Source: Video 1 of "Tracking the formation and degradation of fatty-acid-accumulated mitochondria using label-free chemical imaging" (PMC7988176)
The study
The authors use coherent anti-Stokes Raman scattering (CARS) and multiphoton fluorescence microscopy to follow organelles and their metabolism in living cancer cells under temperature stress.

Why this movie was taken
It is part of the first look at cells after cooling. Live, unlabelled MIAPaCa-2 cells were taken from the incubator and kept at room temperature (24 °C) for about 1 h, in dishes sealed with Parafilm without added CO2, before imaging. Grey level is the CARS signal at the CH2 stretching vibration, which is strong where lipid is abundant; the paper says lipid droplets are bright in this channel. There is no fluorescent marker. Frames were typically 2.2 s apart, in sequences of 100; this file has 97, so probably about 3.5 min. No clock or scale bar is visible in the frames supplied.

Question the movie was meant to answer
What do lipid-rich structures look like in cells after cooling, and how do they behave over time?

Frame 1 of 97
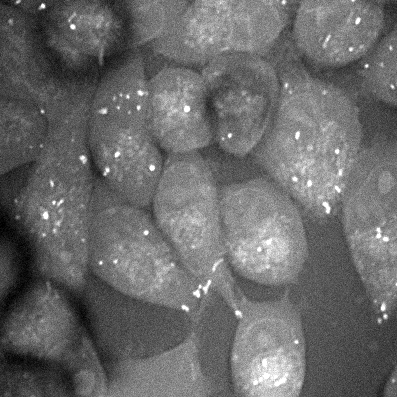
These are living pancreatic cancer cells (MIAPaCa-2), and the experiment asks how their lipid stores are arranged and move after about an hour at 24 °C. Lipid droplets hold triglycerides and sterol esters inside a phospholipid monolayer. They form from the endoplasmic reticulum (ER) and supply fatty acids for membranes and mitochondrial oxidation. In other cells, kinesin and dynein carry them along microtubules [PMC9527339], in short runs between periods of confined jiggling. Cooling should slow motors and lipid enzymes and stiffen membranes, though 24 °C need not stop transport.

At the start, the cells remain packed together with smooth, intact outlines and no obvious blebbing. CH2 signal is strongest in compact puncta, most likely lipid droplets, and their number varies widely between cells. Some lie in the grainy cytoplasm, probably rich in ER and mitochondria, beside smoother nuclei, a few with visible nucleoli. Others gather at tapered cell ends and near cell contacts, so the stores are not confined to the perinuclear region. Several bright bodies are paired, which could mean touching droplets or fusion. A few are slender, smooth rods, including one at the contacts and one in a rounded cell. Surface tension rounds up a free droplet, so these rods may be droplet rows or elongated organelles such as lipid-loaded mitochondria. One frame cannot separate these, show motility, or, without a 37 °C control, attribute the arrangement to cooling.

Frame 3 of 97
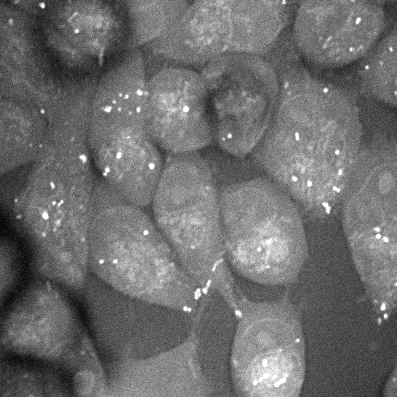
Lipid droplets remain mobile after cooling, but each follows its own local path. Over about 4.4 s, one droplet in the rounded cell beside the cluster moves in two small steps in the same direction. In the neighbouring elongated cell, an elongated lipid body shifts toward a cluster and one small droplet slips sideways, while adjacent droplets barely move. Cell outlines and nuclei hold still, so drift of the dish or whole-cell movement cannot explain this. The mix suggests that some droplets are tethered or caged by ER and cytoskeleton while others are freer, perhaps pulled by motors. Three frames cannot distinguish motor runs from random motion.

Some elongated bodies now resolve into two adjoining spots, including one at a tapered cell end, which favours touching droplets over completed fusion there. One droplet near the margin of a large cell brightens sharply, most likely by moving into the focal plane; lipid synthesis would be far slower.

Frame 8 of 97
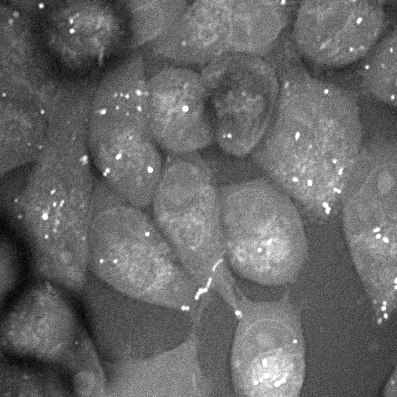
Some droplets now keep one heading long enough to favour directed transport over random jiggling, so 24 °C has not halted traffic here. In the upper cell of the cluster, a small droplet climbs over about 11 s, roughly a tenth of a cell width, into line with its neighbours, as if sharing a microtubule or ER track. A larger one shifts toward the cell margin in the first few seconds, then stalls. In the elongated cell alongside, a droplet nears the group below it, fastest at the end. Most others hold position, so this is neither cell drift nor bulk flow. Motors probably drive these runs, though cytoplasmic or ER motion could carry them too.

At the tapered cell contacts, the droplets pack against the lower of two slender rods that lie end to end, so droplets and rod look like one string; the upper, curved rod stays still and a gap still separates the two. The droplets probably crowd within a narrow process; coalescence should yield rounder bodies, so fusion is not shown. The rods may be elongated organelles, perhaps mitochondria, rather than rows of droplets. Faint spots newly visible elsewhere probably entered focus.

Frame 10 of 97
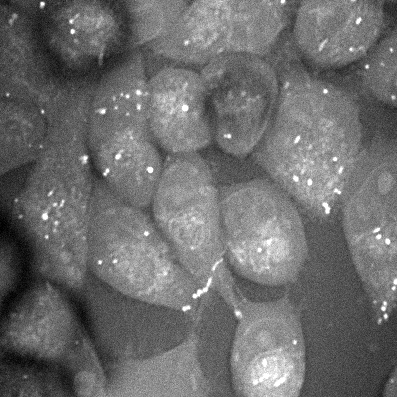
Droplet traffic stays intermittent and independent, even within one cell. In the large cell, an elongated lipid body shifts and tilts within about 2 s, then nearly halts with a slight recoil. Its shape persists, so it is probably two adhering droplets carried and turned together; motor pulling against a tether could do this, as could a brief push from the surrounding cytoplasm. Near the edge of the cell layer, one droplet instead keeps the same heading through both steps, while in the tapered cell the outermost droplet edges away from a neighbour that stays put.

At the cell contacts, the string again shows distinct beads, and the end nearest the tapered cell reaches slightly farther along the process. This supports crowded, unfused droplets. The pair in the cell beside the rounded one draws closer but remains double, so contact, or overlap in depth, is likelier than fusion. A rod-like body in another rounded cell brightens, most likely on entering focus.

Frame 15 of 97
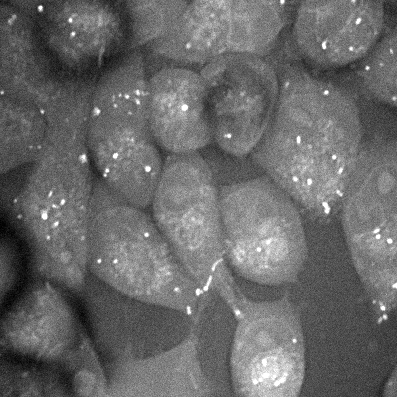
A lipid droplet is leaving the crowd at the cell contacts and travelling back into the neighbouring tapered cell. The bead at the string's near end separates, runs toward the cell body by roughly a quarter of a cell width over about 11 s, and slows at the end. This is the clearest evidence yet that sustained transport persists at 24 °C. Dynein probably pulls it inward along a microtubule, though polarity is unknown and cytoplasmic flow remains possible. Its departure shows that this droplet had not fused with the others, and places it in the tapered cell. The pair at that cell's tip swings from lying across to pointing along its neighbour's process without following, so it is probably tethered.

In the upper cell of the cluster, a droplet climbs toward the row while a larger body nears the margin. Below, an elongated body becomes round, while a pair at the edge resolves into two beads. In a rounded cell, a faint rod likewise turns compact and much brighter within about 4 s. A rod tipping toward the viewing axis would both shorten and brighten, so rotation or overlap in depth explains such rounding and fusion remains unproven.

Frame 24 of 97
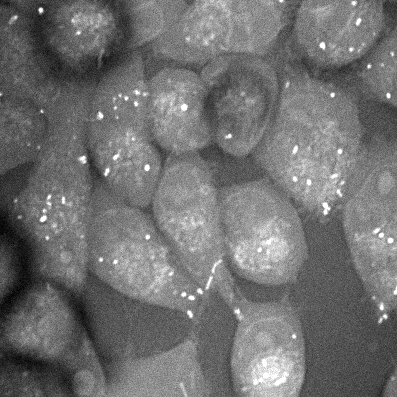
Lipid droplets still move in bursts separated by pauses, and neighbours in one cell move at different times and in different directions. In the large cell, the elongated body sits still for about 9 s, then travels and tilts over a few seconds, halting with a slight recoil. One droplet near the cell's edge jumps in about 2 s and then rests; another waits, then steps outward late. Cytoplasmic flow would carry neighbours together, so this staggered pattern fits motors engaging and releasing droplet by droplet, probably with tethers limiting each run.

At the contacts, the droplet that had run into the tapered cell most likely reverses and creeps back toward the tip. Reversal suggests kinesin and dynein acting on one droplet, although recoil is possible. Beads peel off the string one after another and spread into the tip, confirming unfused droplets there. Once they leave, two smooth rods remain end to end with only a narrow notch between them, because the lower rod has edged closer to the upper one. Neither rod has broken into beads, which favours elongated organelles over strings of droplets.

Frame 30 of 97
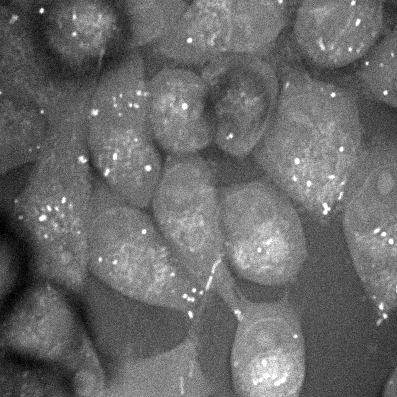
Lipid droplets in one cell pause and move on separate schedules, as expected if motors engage each droplet independently. In the upper cell of the cluster, one bead waits for about 9 s, then closes on its neighbour in two quick steps, ending beside it but still distinct. Meanwhile the larger body creeps outward, stalls, and steps again toward the margin. These opposing paths argue against shared cytoplasmic flow.

Elsewhere, lipid bodies turn as well as travel. In the elongated cell, two stacked droplets end up side by side, mostly within the first 7 s. The large cell's elongated body shifts toward the tapered end and looks rounder, although rotation in depth could mimic fusion. In a rounded cell, a compact bright spot opens within about 4 s into a smooth, slightly dimmer rod. A rigid rod tipping back into the focal plane would do this, more simply than droplets swinging apart, since no separate beads appear.

At the contacts, beads in the tapered tip rearrange while the two end-to-end rods barely move, so crowding or tethering there is uneven. In the same tapered cell, another droplet drifts away from the tip in small steps.

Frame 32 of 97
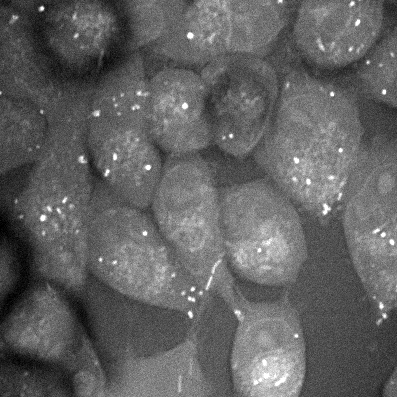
Contact between lipid droplets here is still reversible. In the cell enclosed by a dark crescent, a bright body that looked almost single separates into two beads within about 2 s, and a clear gap remains, so they had been touching or overlapping in depth rather than merged. In the upper cell of the cluster, the opposite happens: one of two small droplets swings in against its neighbour, yet both stay distinct. Close approach alone is therefore poor evidence of fusion.

The larger body in that cell, which had been edging outward, now shifts slightly back inward. Opposing motors or recoil from a tether could reverse it. In the broad cell above, a large droplet instead advances steadily through both steps, so a directed run is plausible. The two rods at the contacts barely move. The flat cell below holds two short rods of similar length side by side, and the inner one slides sideways, more like displacement by surrounding cytoplasm or membrane than a run along its axis.

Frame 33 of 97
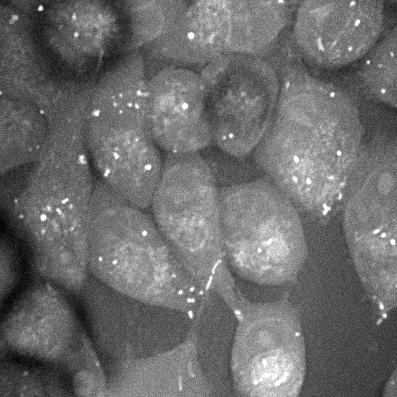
Droplet contacts keep breaking as easily as they form. In the upper cell of the cluster, the small droplet that had just swung against its neighbour moves off again within about 2 s, leaving a clear gap. Their contact was therefore transient, probably a brief collision or a weak tether rather than a step toward fusion. The pair in the dark-crescent cell stays separate, so its parting was not a momentary focus effect.

Single droplets still move while neighbours rest. In the large cell, one droplet near the side steps toward the tapered end, while the three-lobed cluster there and most other droplets hold position, which argues against bulk flow. In the tapered cell, the bead farthest from the contacts steps toward the cell body, while the rod barely changes. Motors could drive either step, but one interval cannot exclude random motion. The larger body in the upper cell has stalled after its inward step, so a sustained reversal is not shown.

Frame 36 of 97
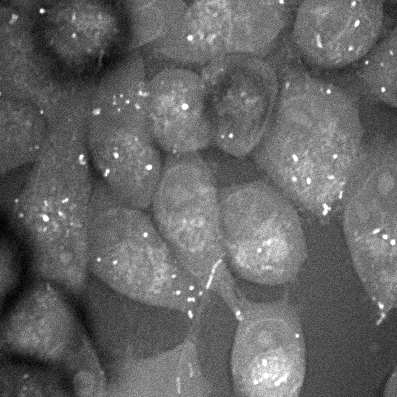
Some droplets now keep a heading across several frames, which strengthens the case for directed transport at 24 °C. In the large cell, what is probably the same side droplet keeps moving inward and toward the tapered end over about 6.6 s, while one near the opposite end moves inward but away from that end. The main cluster stays put, so bulk flow or cell drift fits poorly; separate motor runs are likelier, though local ER movement is possible. In the tapered cell, the bead farthest from the contacts also creeps on toward the cell body. At the contacts, the upper rod stays in place but the lower one edges toward it, so only a faint notch still separates them.

In the upper cell of the cluster, one small droplet moves steadily and even speeds up slightly, whereas its neighbour shifts early and then stops. An elongated body there becomes rounder, as a compact body in the adjoining elongated cell opens into two lobes. Both probably reflect touching droplets turning in depth, so fusion remains unproven.

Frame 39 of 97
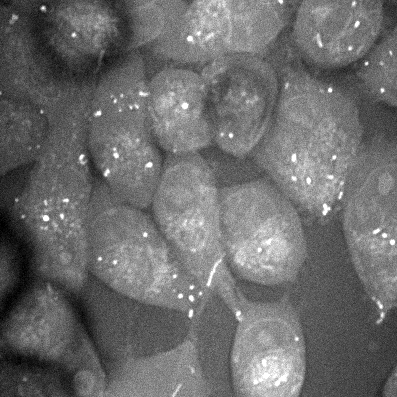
Droplets here switch abruptly between rest and motion, which fits motors engaging for short runs. In the upper cell of the cluster, one small droplet stays put for about 4.4 s, then crosses about 7% of the cell width in about 2 s and ends beside a neighbour that has not moved. If the cell is about 15 µm wide (a guess, without a scale bar), that is at least 0.5 µm/s, plausible for kinesin or dynein, though a single jump could also be recoil from a released tether.

Nearby, two stacked droplets close into one elongated body and then separate again, so this contact too was reversible. The larger marginal body shifts slightly inward and changes orientation without a sustained run, probably because it is tethered. At the tapered tip, one bead edges toward the contacts. There the notch between the two rods disappears: the lower rod advances by roughly a sixth of its length and meets the upper one, which does not move. Both keep their straight sides, so this looks like one elongated body sliding onto another rather than droplets coalescing. In the flat cell below, the inner rod tilts progressively as well as shifting, and the marginal one bends and foreshortens, which suggests flexible rods pushed or turned by local cytoplasm rather than travel along an axis.

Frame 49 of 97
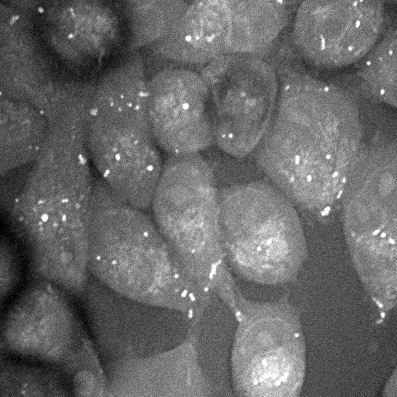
Two lipid-rich rods slide past each other at the cell contacts. The lower one advances by nearly half its length, mostly in the first 13 s, and comes to lie alongside the upper one, so their joint outline shortens by about a third and becomes thicker and lobed. The far end of the upper rod stays put, so only one partner is being moved. This fits an elongated organelle hauled along a track better than droplets coalescing. A mitochondrion rich in fatty acid is a good candidate, since mitochondria are carried along microtubules by kinesin-1 and dynein [PMC8319186], although nothing here labels them. The two rods may even lie in different cell processes. A bead left over from the earlier string, which had rested below the rods, jumps up just behind the lower one about halfway through. In the tapered tip, scattered droplets bunch into two close groups, a reminder that clustering need not mean fusion.

In the upper cell of the cluster, the marginal body first edges inward, pauses, then steps outward and dims, probably leaving focus. This repeated back-and-forth fits opposing motors or an elastic tether. The nearby stacked pair looks single for several seconds, then lengthens again, so the two probably rotated in depth.

In the large cell, one side droplet moves inward while its neighbour moves outward, again against bulk flow. The flat cell's inner rod tilts further and slips out of view, while the one at its margin stays.

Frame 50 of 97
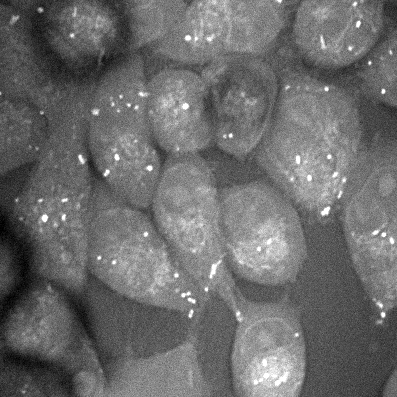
Droplet groups in the tapered cell's tip loosen almost as soon as they form. Within about 2 s, each of the two close groups resolves into a pair of beads, one bead slipping toward the contacts while the lowest body and the one nearest the cell body barely move. The bunching was therefore temporary crowding or overlap in depth, with no sign of fusion. Weak tethers to ER or short motor pulls could reshuffle the droplets, but one interval cannot separate these from random motion.

In the upper cell of the cluster, the marginal body shifts slightly back inward, continuing its reversals without a sustained run, as a tethered droplet would. At the narrow end of the cell at the edge of the layer, a slender body becomes compact beside a nearly fixed bead, most likely by turning in depth. The overlapped rods at the contacts keep their shortened outline, and most other droplets rest.

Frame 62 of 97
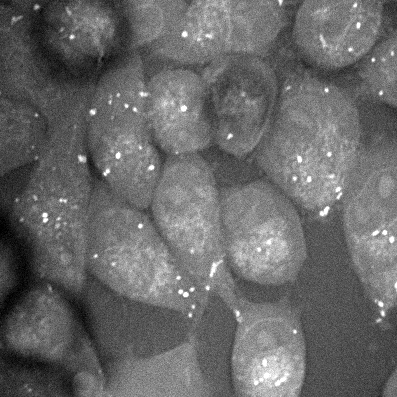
Droplets still alternate between rest and short runs. In the tapered cell, the droplet farthest from the contacts rests for about 7 s, travels away from the tip for roughly 13 s, then stops. This sustained run fits motor transport, while its slowing halt suggests detachment or a tether. In the upper cell of the cluster, however, the marginal body and several small droplets shift slightly in the same direction, so local ER or cytoplasmic movement may also carry some lipid there.

In the dark-centred cell, two droplets close within about 13 s into one elongated body and remain together for the next 13 s or so. This contact outlasts several earlier ones, but the uneven shape suggests adhesion or overlap in depth rather than completed fusion. Meanwhile, the crowded tip of the tapered cell spreads into separate beads, and a compact body in the elongated cell resolves into two, so clustering remains largely reversible. The overlapped rods at the contacts barely change. In the flat cell, a second rod comes back into view, lies against the marginal one for a few seconds and slips away again.

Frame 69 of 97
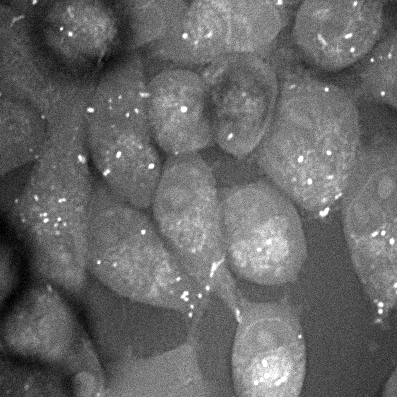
Droplet contact in these cells can end abruptly. In the upper cell of the cluster, one small droplet closes almost onto a neighbour over about 4 s, then within roughly 2 s jumps clear by about a tenth of the cell width. It travels a little farther, then slides partway back without touching again. Such a step fits a motor pull or the release of a tether, and the partial return suggests elastic recoil, while the neighbour moves little. The pair in the dark-centred cell, by contrast, has remained elongated and together for the whole interval, so adhesion there looks more stable, though still not fused.

In the tapered cell, two droplets far from the tip end up displaced by similar amounts in the same direction, but one appears to move early while the other rests for about 7 s and then accelerates. That staggered timing favours separate pulls over shared flow. At the tip, one bead moves early toward the contacts as others bunch up behind it. In the cell below, a lone droplet runs outward and stalls near the margin. The overlapped rods barely change.

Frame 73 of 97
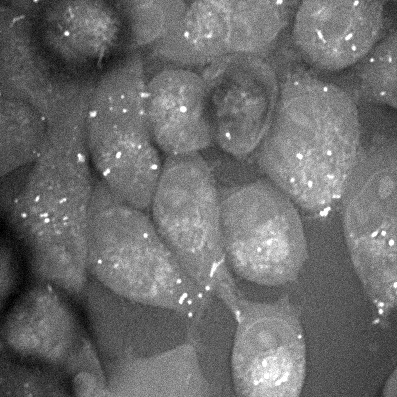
Some droplet pairs now turn as linked units, suggesting real adhesion rather than chance overlap. In the dark-centred cell, the elongated body swings progressively through upright to the opposite tilt over about 9 s and shows two unequal lobes. Its parts stay joined while rotating, so adhering droplets fit better than a fused sphere; motor pulls or ER movement could twist them.

In the upper cell of the cluster, the marginal body steps inward within about 2 s and stalls. A small droplet there waits about 6.6 s, then shifts sideways and dims as its neighbour moves elsewhere. The dimming probably means it left focus, and the staggered timing again fits separate pulls or tether release.

In the tapered cell, one droplet travels toward the tip for about 4 s, then rests, while the tip's compact group spreads into a short row. The rod and the lone droplet at the margin of the cell below barely change, consistent with tethering or confinement.

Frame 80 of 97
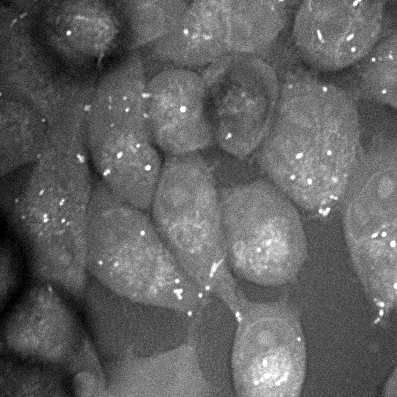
Lipid droplets continue to rest and move on separate schedules. In the upper cell of the cluster, a bright droplet near the inner margin creeps inward by about a tenth of the cell width over 15 s, with its largest step near the end. The larger marginal body, at the border with the elongated cell, instead rests for about 7 s, then jumps outward along the edge by more than a tenth of the cell width, recoils slightly and dims, as expected if an elastic tether checked its run while it drifted out of focus. In the elongated cell, one droplet stays put for about 11 s, then accelerates along the cell, while a neighbour progressively dims in place. Separate motor pulls fit this staggering, though local ER movement could contribute.

At the tapered tip, a pair and a nearby bead shift toward the cell body and bunch into a compact, still lobed group, while the two beads nearest the rods stay still. The joined pair in the dark-centred cell swings back toward its earlier tilt, so its rotation is reversible, more like wobble around a tether than sustained twisting. The flat cell's marginal rod disappears within about 4 s, most likely by leaving the focal plane, since breakdown would be expected to leave fragments.

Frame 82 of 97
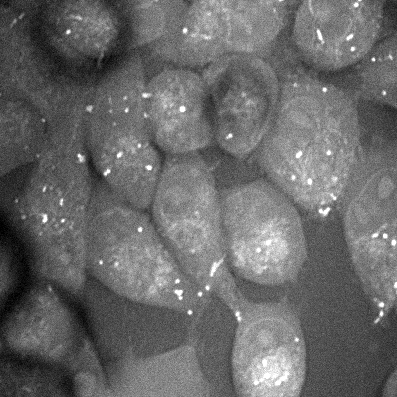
Adhering lipid droplets turn independently, even inside one cell. In the large cell, the elongated body steepens within the first 2 s, while a joined pair near the tapered end holds its angle and then pivots in the next 2 s. A faint droplet beneath the opposite margin also waits, then jumps along the cell edge as its bright neighbour stays put. This timing argues against whole-cell motion or shared flow; separate motor pulls or local ER movements are likelier, with tethers turning a pull into a pivot.

In the tapered cell, the isolated droplet moves away from the tip through both steps, a short but consistent run. The lone droplet stalled at the margin of the cell below edges inward, so it was not permanently anchored. In the elongated cell, one droplet moves early and stops, while two nearby droplets close late into a single lobed body, as contact or overlap in depth would produce. Fusion is still not shown.

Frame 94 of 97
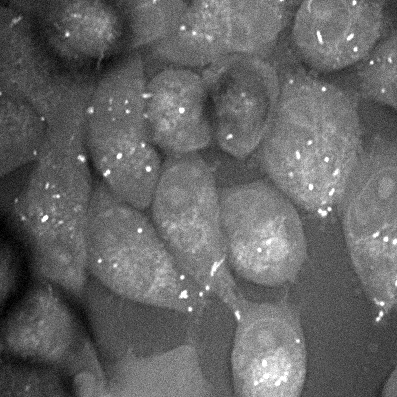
Lipid droplets in the large cell keep moving along separate paths. One droplet brightens beside the elongated body from about 13 s onward and stays visible, most likely entering focus rather than forming anew. The elongated body meanwhile swings upright and past it to the opposite tilt. A neighbouring droplet rests for most of the interval, then steps toward the tapered end over the last 9 s or so, as a droplet near the opposite margin brightens and edges away from that end. Such opposed, staggered motion again fits individual motor pulls better than bulk flow. The cluster at this cell's tapered end loosens into distinct beads, so its close packing was not fusion.

In the tapered cell, the compact group and the bead beside it both shift toward the contacts, while the beads nearest the rod barely move. Shared displacement suggests local ER or cytoplasm may carry lipid there. The dark-centred cell's pair turns upright, then tilts back, still joined, which strengthens the idea of a tethered wobble.

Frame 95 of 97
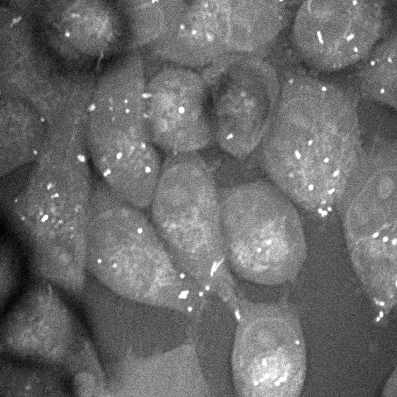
Most lipid droplets rest during these 2 s, and only a few make short, separate moves. In the upper cell of the cluster, the marginal body slips along the cell edge and slightly inward and lengthens, while most of its neighbours barely move. That is another small step of the kind a tethered droplet pair could make under a motor pull or local ER movement. In the adjoining elongated cell, an upper body and its neighbour draw closer but stay distinct. At the tapered tip, the compact group tightens while the beads by the rods stay still. The dark-centred cell's pair remains joined with little change in tilt.

Nuclei stand out a little more strongly in several cells, but the whole field brightens by about 6% at once and nuclear edges do not sharpen relative to their surroundings. This is a flicker in signal level, not a nuclear response or a change of focal plane. Small spots that brighten only now are therefore weak evidence of lipid change.

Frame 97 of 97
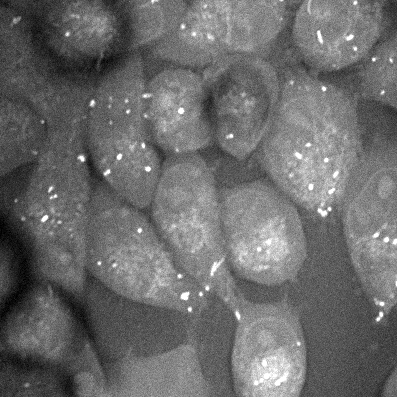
Lipid droplets are still moving one by one as the recording ends. In the upper cell of the cluster, the marginal body jumps along the cell edge within about 2 s and then rests, while a faint small droplet makes a similar brief step roughly the opposite way. At the tapered tip, the compact group shifts toward the contacts late, just as a neighbouring bead backs toward the cell body. These simultaneous opposing steps fit separate motor pulls or tether release better than shared flow.

The joined bodies mostly pivot. The large cell's elongated body swings flatter almost in place, while the dark-centred cell's pair turns late and shows two unequal lobes, confirming that it has not fused.

Over about 3.5 min, the cells keep intact outlines and their droplets remain mobile, mostly confined, with reversible clustering. Cooling therefore has not stopped traffic, but without a 37 °C comparison, slowing or altered droplet number cannot be judged.

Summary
These pancreatic cancer cells probably store neutral lipid in droplets whose movement reflects a contest between pulling and holding. In other cells, kinesin and dynein move droplets along microtubules [PMC9527339], while ER contacts and crowded cytoplasm restrain them. After cooling, most droplets jiggled or rested, and a few made short runs. One left the crowd at the cell contacts at about 20–31 s and had most likely crept back by 51 s. In the upper cell of the cluster, another rested, then jumped just before 84 s. Neighbours moved almost independently (step-to-step correlation about 0.05 even at close range), favouring separate pulls over bulk flow, although a few shared shifts suggest local ER or cytoplasmic movement. Droplets at the tapered tip spread, bunched and respread throughout. The pair in the dark-centred cell was separate at 84 s, closed at about 108–134 s, and then wobbled as a joined, two-lobed body until about 211 s. Fusion was never demonstrated. A second class of lipid-rich body, slender rods, kept a rod shape while turning and sliding. At the contacts, two lay end to end until the lower slid alongside the upper at about 77–97 s. Nuclei and cell outlines changed little.

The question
The movie answers it partly. After cooling, lipid-rich structures are mainly compact droplets, single, paired or clustered, plus a few smooth rods. They are unevenly shared between cells and sit in the cytoplasm, at margins and in tapered tips (frames 1, 24, 97). They pause, step, reverse, pivot and regroup: frames 10–24 show a run and probable reversal, 36–39 a jump, 30–33 reversible contact, 36–45 one rod sliding past another, and 69–97 a pivoting pair. What cooling changed remains unanswered, because this movie has no 37 °C control or cooling phase. Sampling every 2.2 s in one plane also limits judgement of fusion, speed and droplet number, and the overall signal flickers by several per cent, so brief brightening means little.

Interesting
1. Lipid-rich bodies clustered beside the nucleus in the lowest cell keep nearly the same arrangement in frames 1–97, while a lone droplet at its margin moves. They could be ER-anchored droplets or crowded lysosomes. The immobility is clear, their identity uncertain. Co-imaging BODIPY, ER and LysoTracker, with tracking before and after nocodazole, would separate these.

2. The rods are probably mitochondria loaded with fatty acid. The captions of the study's other videos name such mitochondria and describe their relocation and their degradation on rewarming; one companion file is a close-up of the contact rods, and another pair shows rods persisting in one cell, then later largely replaced by compact bodies. Here, a rod in a rounded cell shrinks to a bright spot and reopens (frames 13–27), as a rigid rod tipping in depth would, and the flat cell's two rods drift, tilt and leave view. Confidence in the shape is high, in the identity moderate, since nothing in this movie labels mitochondria. Mitochondrial dye with fast z-stacks of the same cells, cold and rewarmed, would test it.

3. The dark-centred cell appears partly wrapped by a ring of cytoplasm across a dark crescent, throughout the movie. This could be a cell-in-cell structure, a large vacuole or simple overlap. Confidence is low. Z-stacks with membrane and nuclear labels would decide, and comparison with 37 °C cells would test any link to cooling.

